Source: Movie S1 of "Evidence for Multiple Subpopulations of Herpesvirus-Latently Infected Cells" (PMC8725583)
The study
The authors use single-cell RNA sequencing on primary effusion lymphoma cell lines latently infected with Kaposi's sarcoma-associated herpesvirus (KSHV), to ask whether cells within one line are alike in viral and cellular transcription. They also compare growth in suspension, in upright flasks, with growth in horizontal flasks coated with fibronectin.

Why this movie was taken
It is part of the description of how the cultures grow. BCBL-1 cells (human, KSHV-positive, EBV-negative) were seeded at 2.5 × 10^5 cells/mL, 5 mL per well, in a fibronectin-coated 6-well plate, in RPMI with 20% fetal bovine serum and without methylcellulose. No drug or virus-inducing treatment is mentioned. Single greyscale panel; no fluorescent marker is described. The recording covers 96 h (4 days). The frame interval and scale are not stated, and no clock or scale bar is visible in the first and last frames. Many frames in the file are repeats.

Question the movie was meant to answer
How do BCBL-1 cells behave on a fibronectin-coated surface over four days, in attachment, shape and number?

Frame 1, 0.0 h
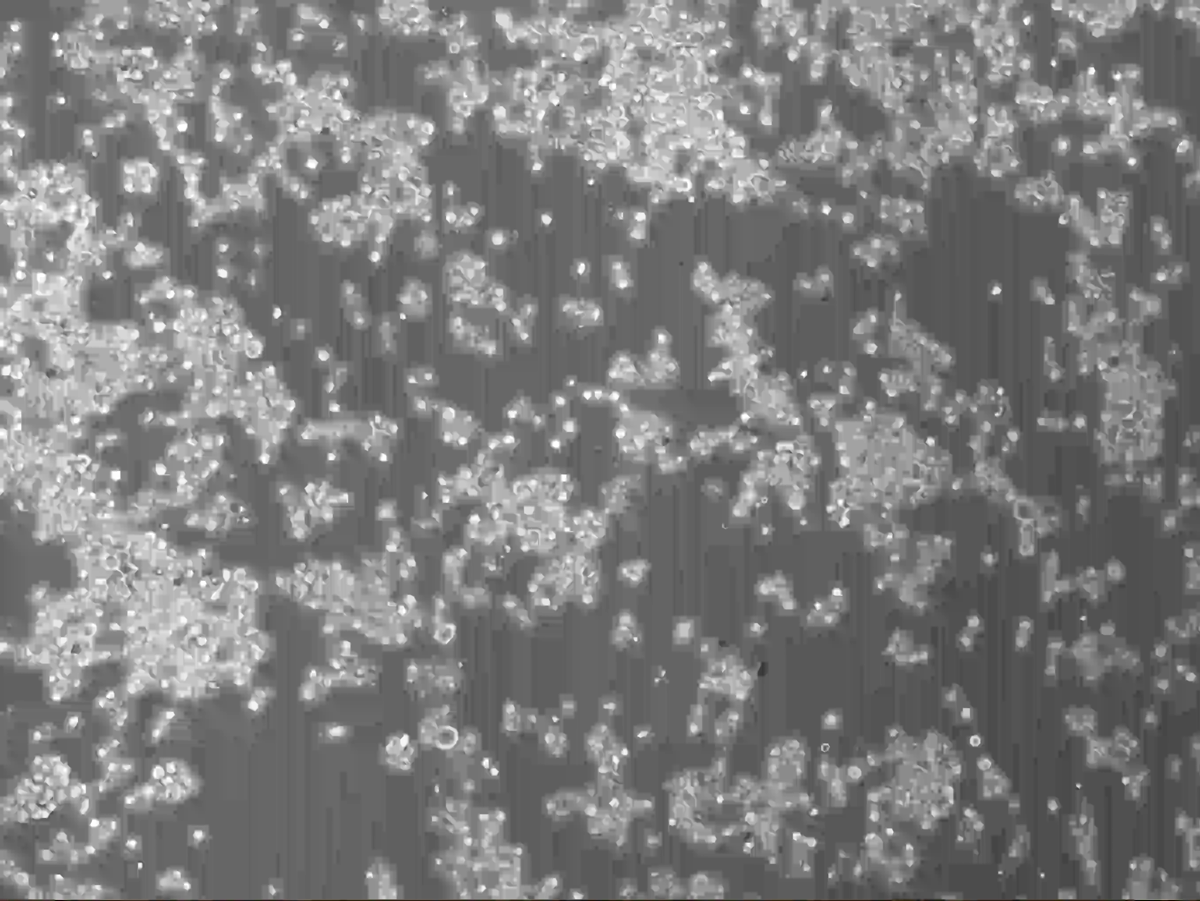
BCBL-1 cells are malignant B-lineage cells from a primary effusion lymphoma, a tumour that normally grows unanchored in body-cavity fluid. Each cell carries KSHV, known from other work to persist mostly as nuclear episomes tethered to host chromosomes by the viral protein LANA. Latent viral products support proliferation and survival, while a small minority of cells usually enters the lytic cycle spontaneously. Nothing in this unlabelled image distinguishes latent from lytic cells.

Fibronectin offers these suspension cells a matrix ligand, which lymphoid cells can bind through integrins such as α4β1 and α5β1. The movie tests whether they hold on, change shape and keep dividing over four days.

At the start the cells have come down onto the surface but show no clear spreading: most are small, rounded and refractile, as expected of unspread lymphoid cells. They lie as singles, short chains and broad, irregular clumps, with much of the fibronectin still bare. The clumps could reflect cell-cell adhesion carried over from suspension, uneven settling, or both. A still frame cannot separate integrin-bound cells from cells merely resting there; staying put or crawling will be the better test. A few larger ring-like bodies may be swollen, dying cells or bubbles.

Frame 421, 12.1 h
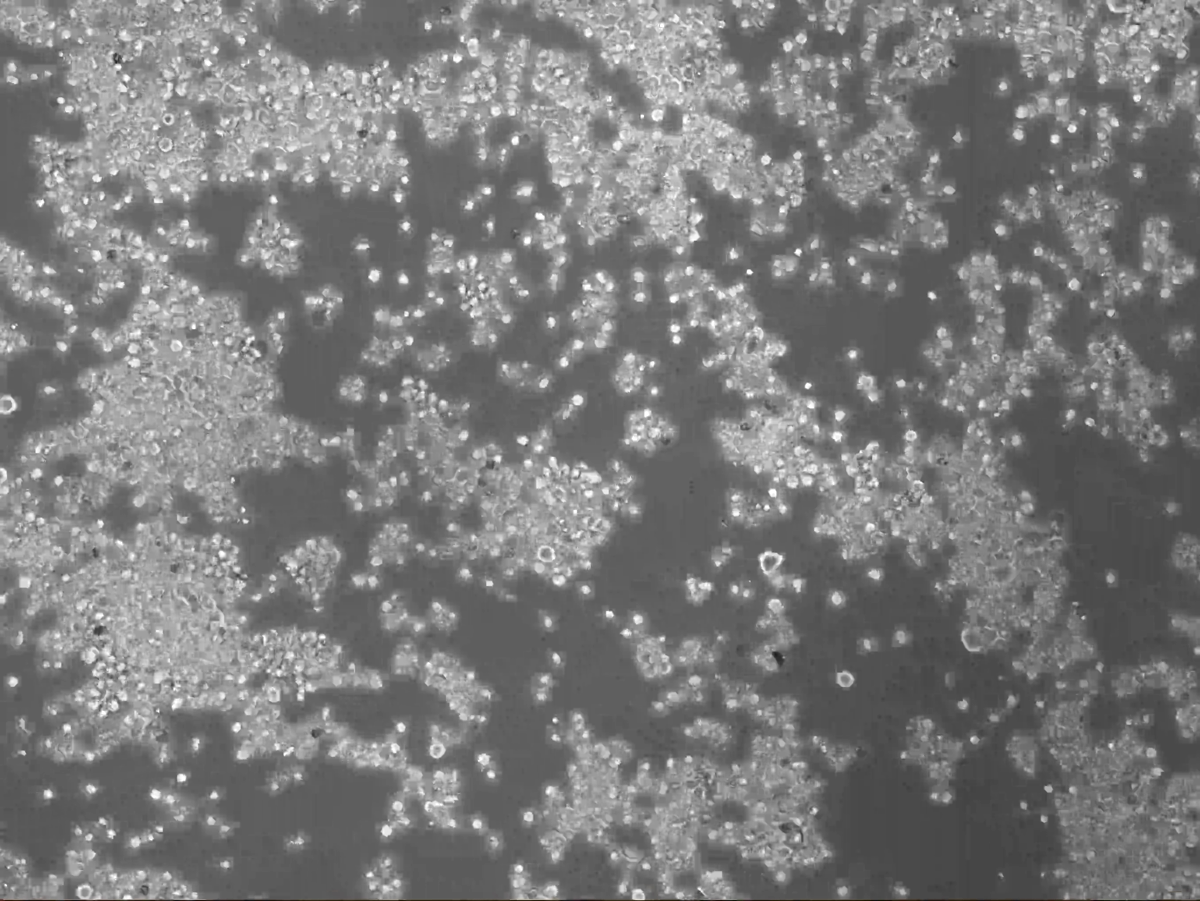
The BCBL-1 cells are rearranging into larger cohesive patches. From 2 to 12 h, chains and small clumps join while gaps open elsewhere, and the largest patches stay roughly in place as their edges are remodelled. A dark speck on the substrate barely shifts, so this is cell movement, not stage drift. Active crawling, cell-cell adhesion and passive jostling of loosely held cells could all contribute, and the images alone cannot separate them.

Within patches, many cells lose their bright rims and press into a polygonal mosaic, clearest near 10 h. That fits crowding and close contact, perhaps with slight flattening, though focus also affects the rims. Isolated cells stay round and unspread, so fibronectin has not made them fibroblast-like.

The patches cover only slightly more surface, rising from about half the field to about 55%, which migration and flattening could explain without division. The large ring-like bodies change position and outline, making fixed bubbles less likely; swollen or unusually large cells are plausible.

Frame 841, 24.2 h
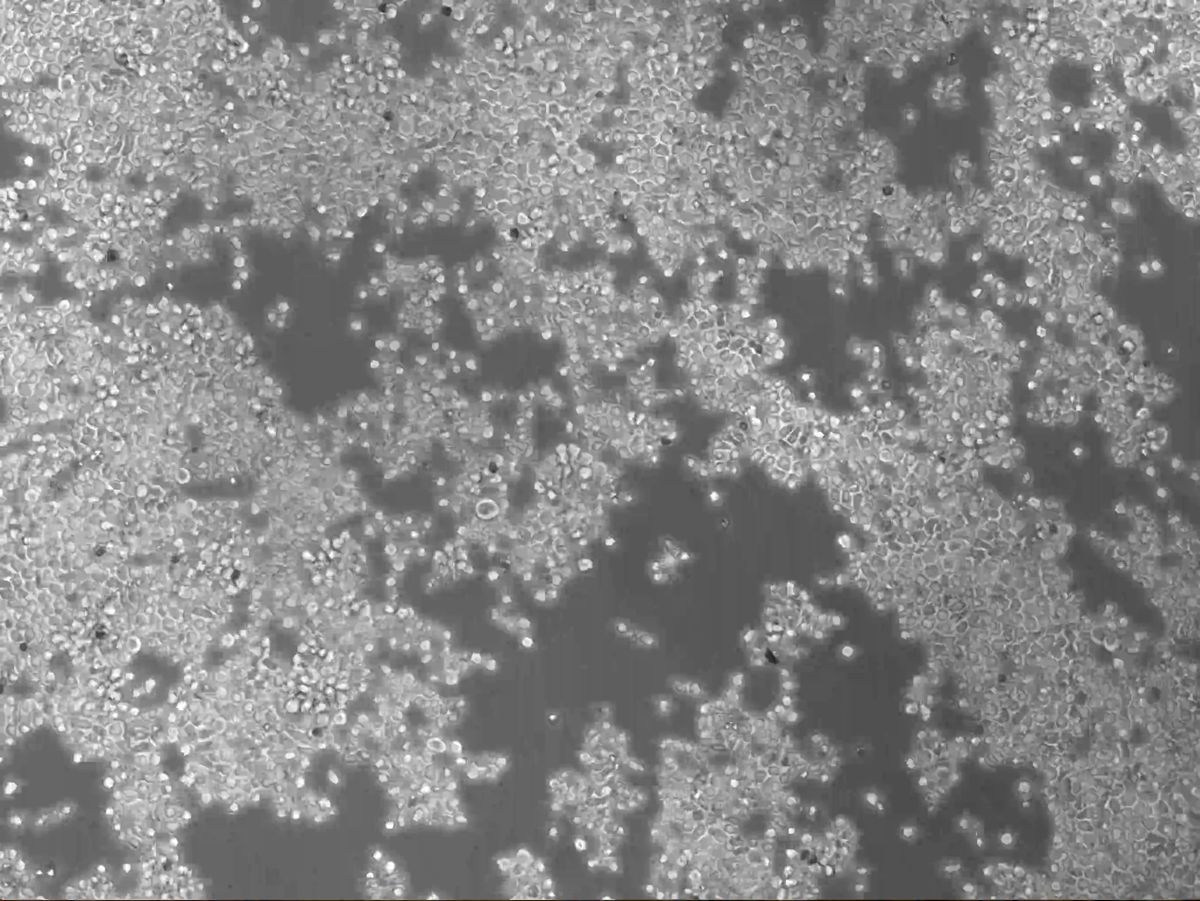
The BCBL-1 patches are joining into a nearly continuous, one-cell-thick-looking sheet, and the population is probably growing. Between 12 and 16 h, scattered singles and chains become fewer as small clumps form; from about 18 h the larger patches extend and bridge, and by 24 h cells cover clearly more of the fibronectin. Bare areas still open and close, so the edges remain mobile.

Crowding alone should shrink the covered area, yet it expands while the mosaic stays tightly packed. Division, which I earlier could not favour over migration and flattening, is now more likely to contribute, although spreading and cells entering from outside the field remain possible and no individual mitosis can be followed.

Polygonal packing now extends through much of the sheet, consistent with broad cell-cell contact and probably some hold on the matrix. Stray cells stay mostly round, so close neighbours seem to shape these cells more than fibronectin alone. A large ring-like cell appears to persist within the central patch, arguing against rapid lysis.

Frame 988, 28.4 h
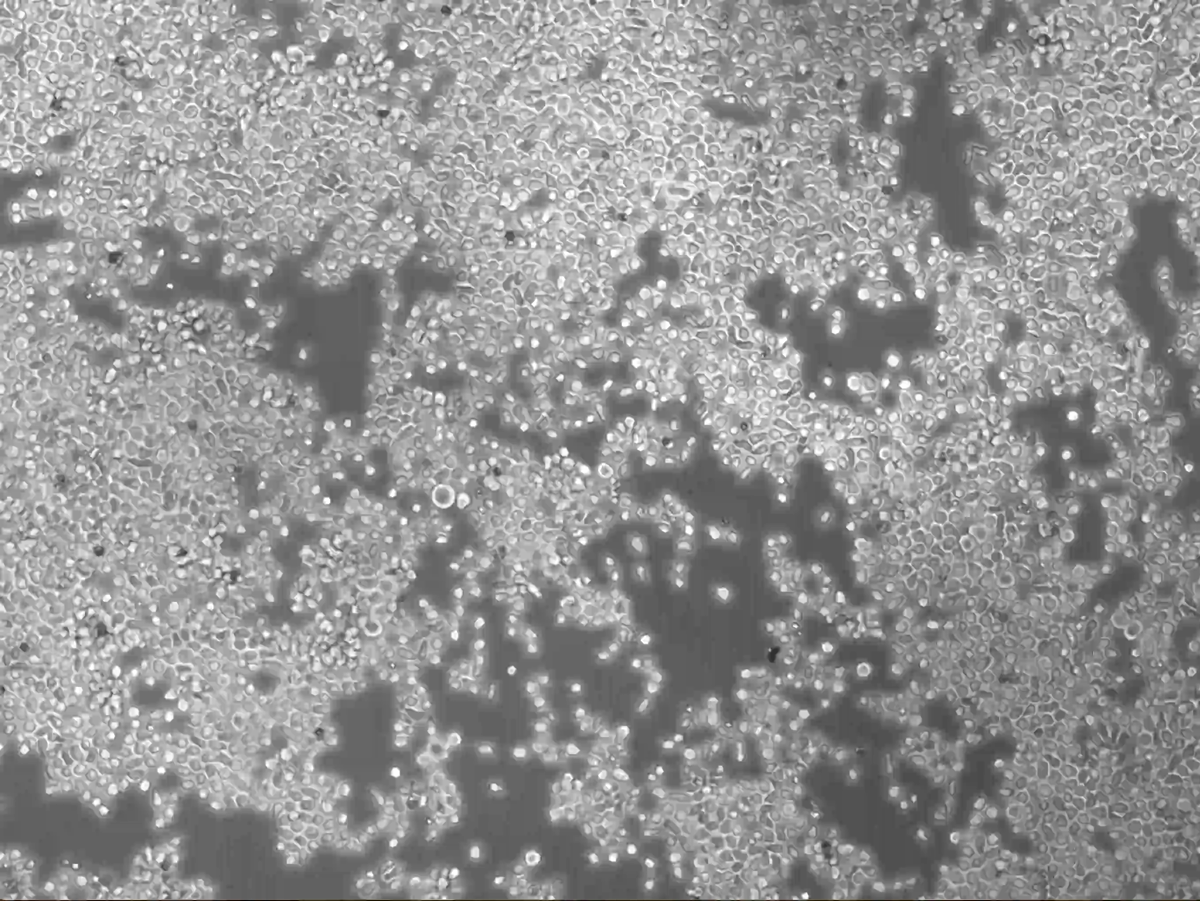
The BCBL-1 cells are filling the remaining bare fibronectin, mainly by loosening from patch edges and dispersing into the gaps, rather than by advancing as one front. In the large central gap, small islands break up and regroup within about 40 minutes, and from 26 h singles and short strings increasingly populate it. By 28.4 h that gap is smaller and subdivided, and several others have narrowed, while substrate specks stay put.

Such rapid exchange suggests weak, reversible cell-cell contacts and a hold on the matrix loose enough to permit movement, unlike the stable junctions of an epithelium. Crawling is plausible, though passive displacement is not excluded.

Division probably still adds cells, but redistribution could account for much of four hours' gain in cover. Cells entering the gaps remain rounded, while crowded neighbours keep their mosaic; sharper outlines now may partly reflect image quality, not new flattening. The large ring-like cell shifts slightly but stays intact.

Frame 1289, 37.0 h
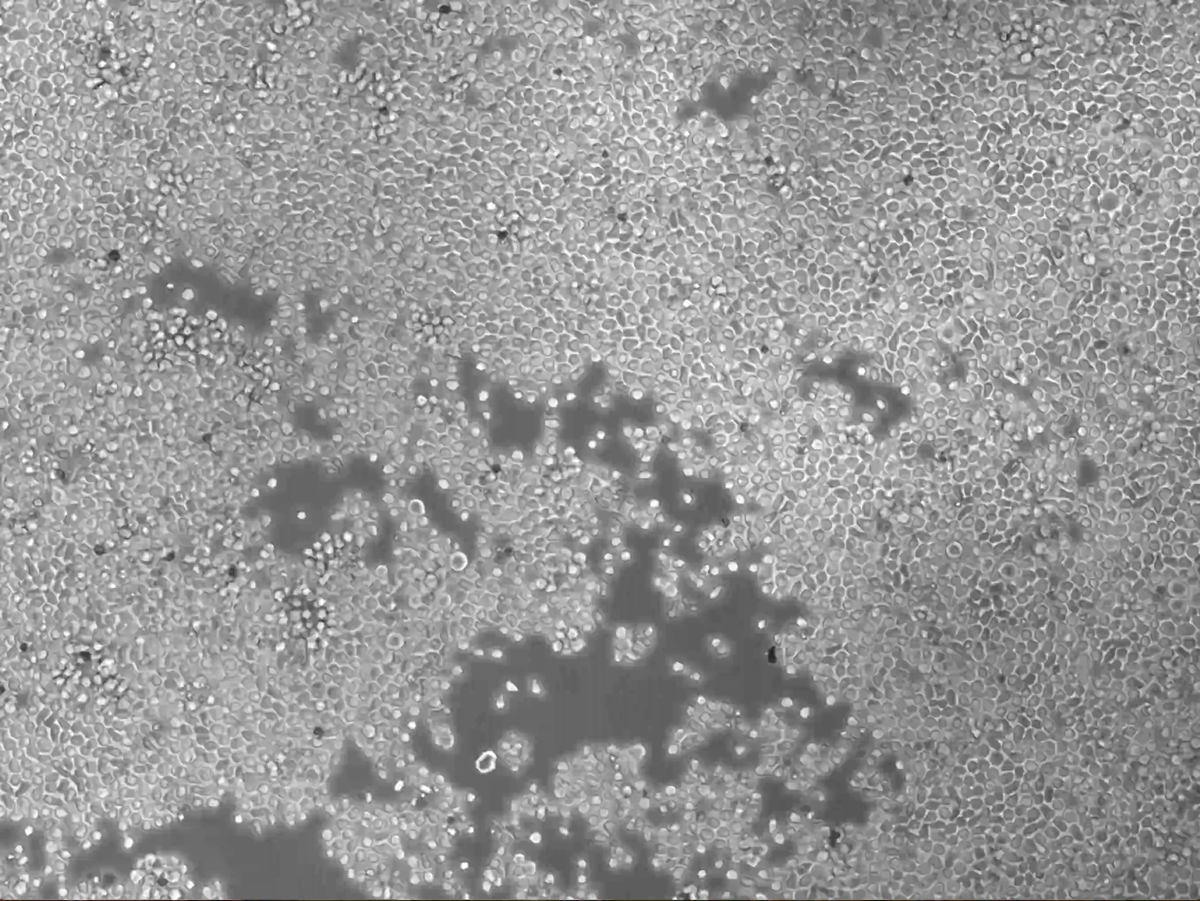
The BCBL-1 population is approaching confluence, with tightly packed sheet now occupying most of the fibronectin. Gaps across the upper and right-hand sheet shrink or close by about 35.6 h, and the polygonal mosaic there becomes more extensive. Because cover rises without visible thinning of the sheet, proliferation looks increasingly likely, though cells could still enter from outside the field.

Closure is uneven. In the central gap, singles and strings gather into compact islands between about 31 and 36 h, and some then join neighbouring cells, leaving cleaner bare areas at 37 h. A new gap opens within the left-hand sheet after 34 h. My earlier emphasis on dispersal was therefore incomplete: cells also regroup, probably through reversible cell-cell adhesion.

Small clusters of bright, rounded cells now stand out against the mosaic, several around dark specks. They may be cells piling onto the sheet, or poorly attached or dying cells; nothing here identifies them as lytic.

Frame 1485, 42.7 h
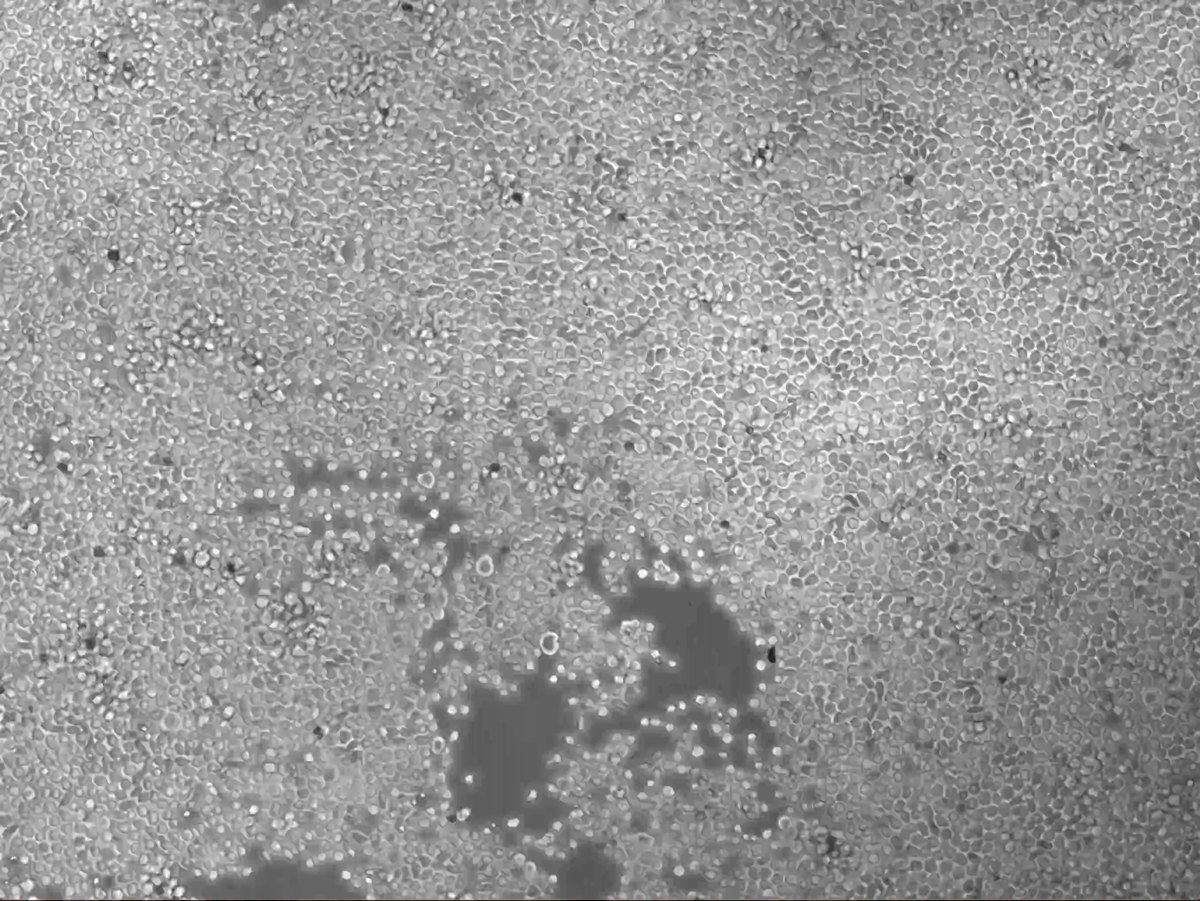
The BCBL-1 cells are closing most of the remaining bare fibronectin, now largely by whole groups moving and merging. The upper, left and right gaps mostly disappear by about 41 h, although one near the top briefly reopens around 39 to 40 h. Islands in the central gap join the left-hand sheet, splitting it into two pockets by 42.7 h.

The large ring-like cell travels several cell diameters, fastest before 38 h, beside a small island that joins the sheet, while a nearby substrate speck stays fixed. Groups can thus shift while holding together, through crawling, pushing by crowded neighbours, or both. Meanwhile singles still scatter through the lower gap, so cohesion remains reversible.

Cover rises again without the mosaic loosening, which further favours proliferation, though no division is resolved. Several bright, rounded clusters persist in place, so they are not just brief pile-ups; their viability remains unknown.

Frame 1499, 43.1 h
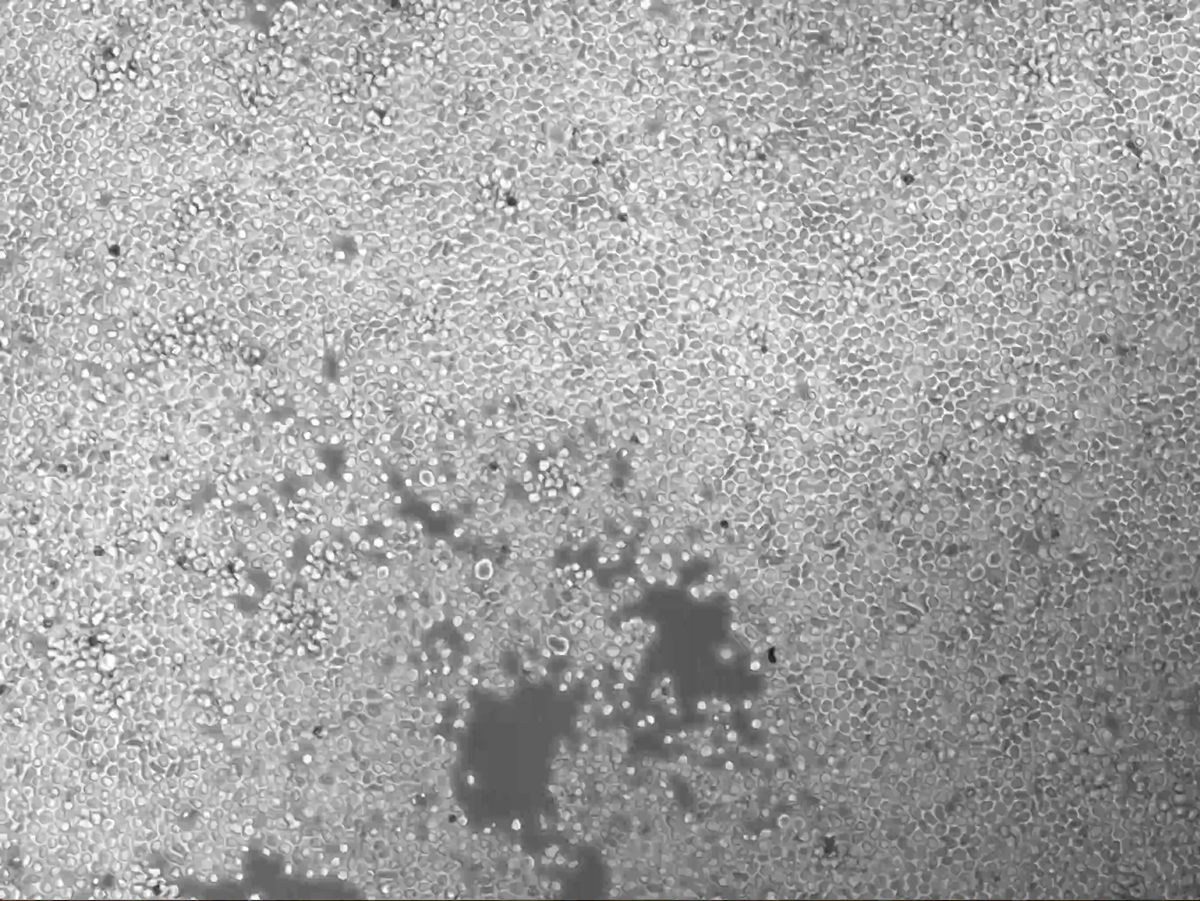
The BCBL-1 sheet makes little net progress in this short interval, but its loose margin keeps exchanging cells. Beside the right-hand pocket, the bare strip below the fixed substrate speck first lengthens, then is partly refilled by 43.1 h, while the pocket's upper right edge moves inward. The left-hand pocket barely changes. Up and to the left of the pockets, the horizontal bare strip breaks into scattered small holes as rounded cells shift among them, and a few pinholes appear in the nearby sheet.

Cells can therefore change places within about 10 to 20 minutes, the time between exposures, much too fast for division to explain these local gains. Crawling, release of weak contacts and passive jostling remain possible. The packed mosaic farther right stays closed, so its cells are probably held mainly by crowding and many neighbours.

The large ring-like cell changes outline but moves little, and the rounded clusters persist. Their stronger contrast accompanies brighter illumination, so it is not evidence of more rounding or death.

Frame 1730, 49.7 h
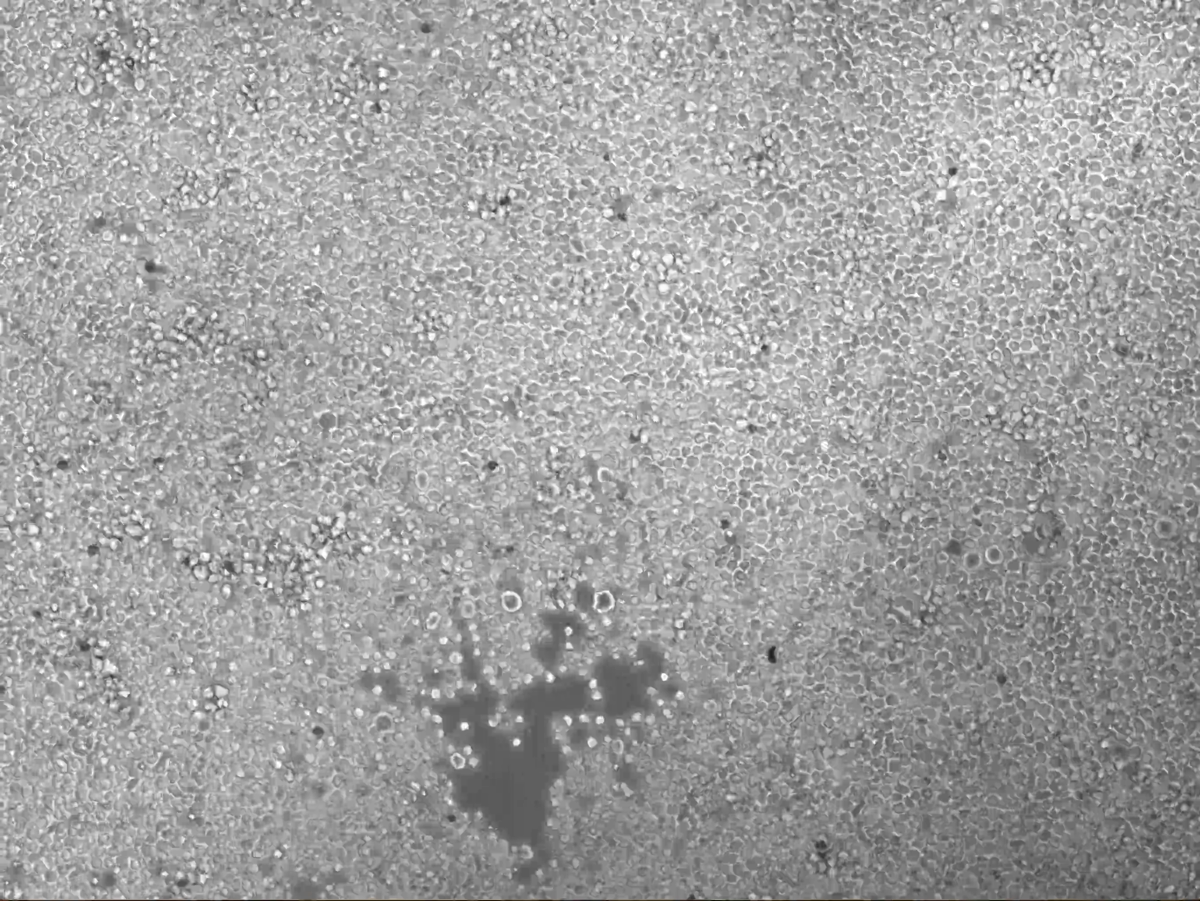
The BCBL-1 cells are nearly confluent, having closed most of their loose margin and reduced the two pockets to one branched gap. The small holes above and to the left of the pockets mostly fill by about 47.5 h, and the bare areas at the lower border shrink. Beside the fixed speck, packed cells take over the right-hand pocket's far side, while the left-hand pocket's left edge barely moves. The cells between the pockets break into small islands, and by 48.6 h the remaining bare areas are joined, so filling one side partly uncovers another.

This uneven closure fits crowded neighbours pushing or crawling into free space, with proliferation probably supplying extra cells. No mitosis can be resolved.

At least two large ring-like cells are present, not just the one I emphasised. One moves mainly before 46.4 h and the other mainly afterwards, in different directions, which points to local rearrangement rather than uniform flow. Both stay intact. Several rounded clusters persist, and two on the left merge into a band, so they too can be remodelled.

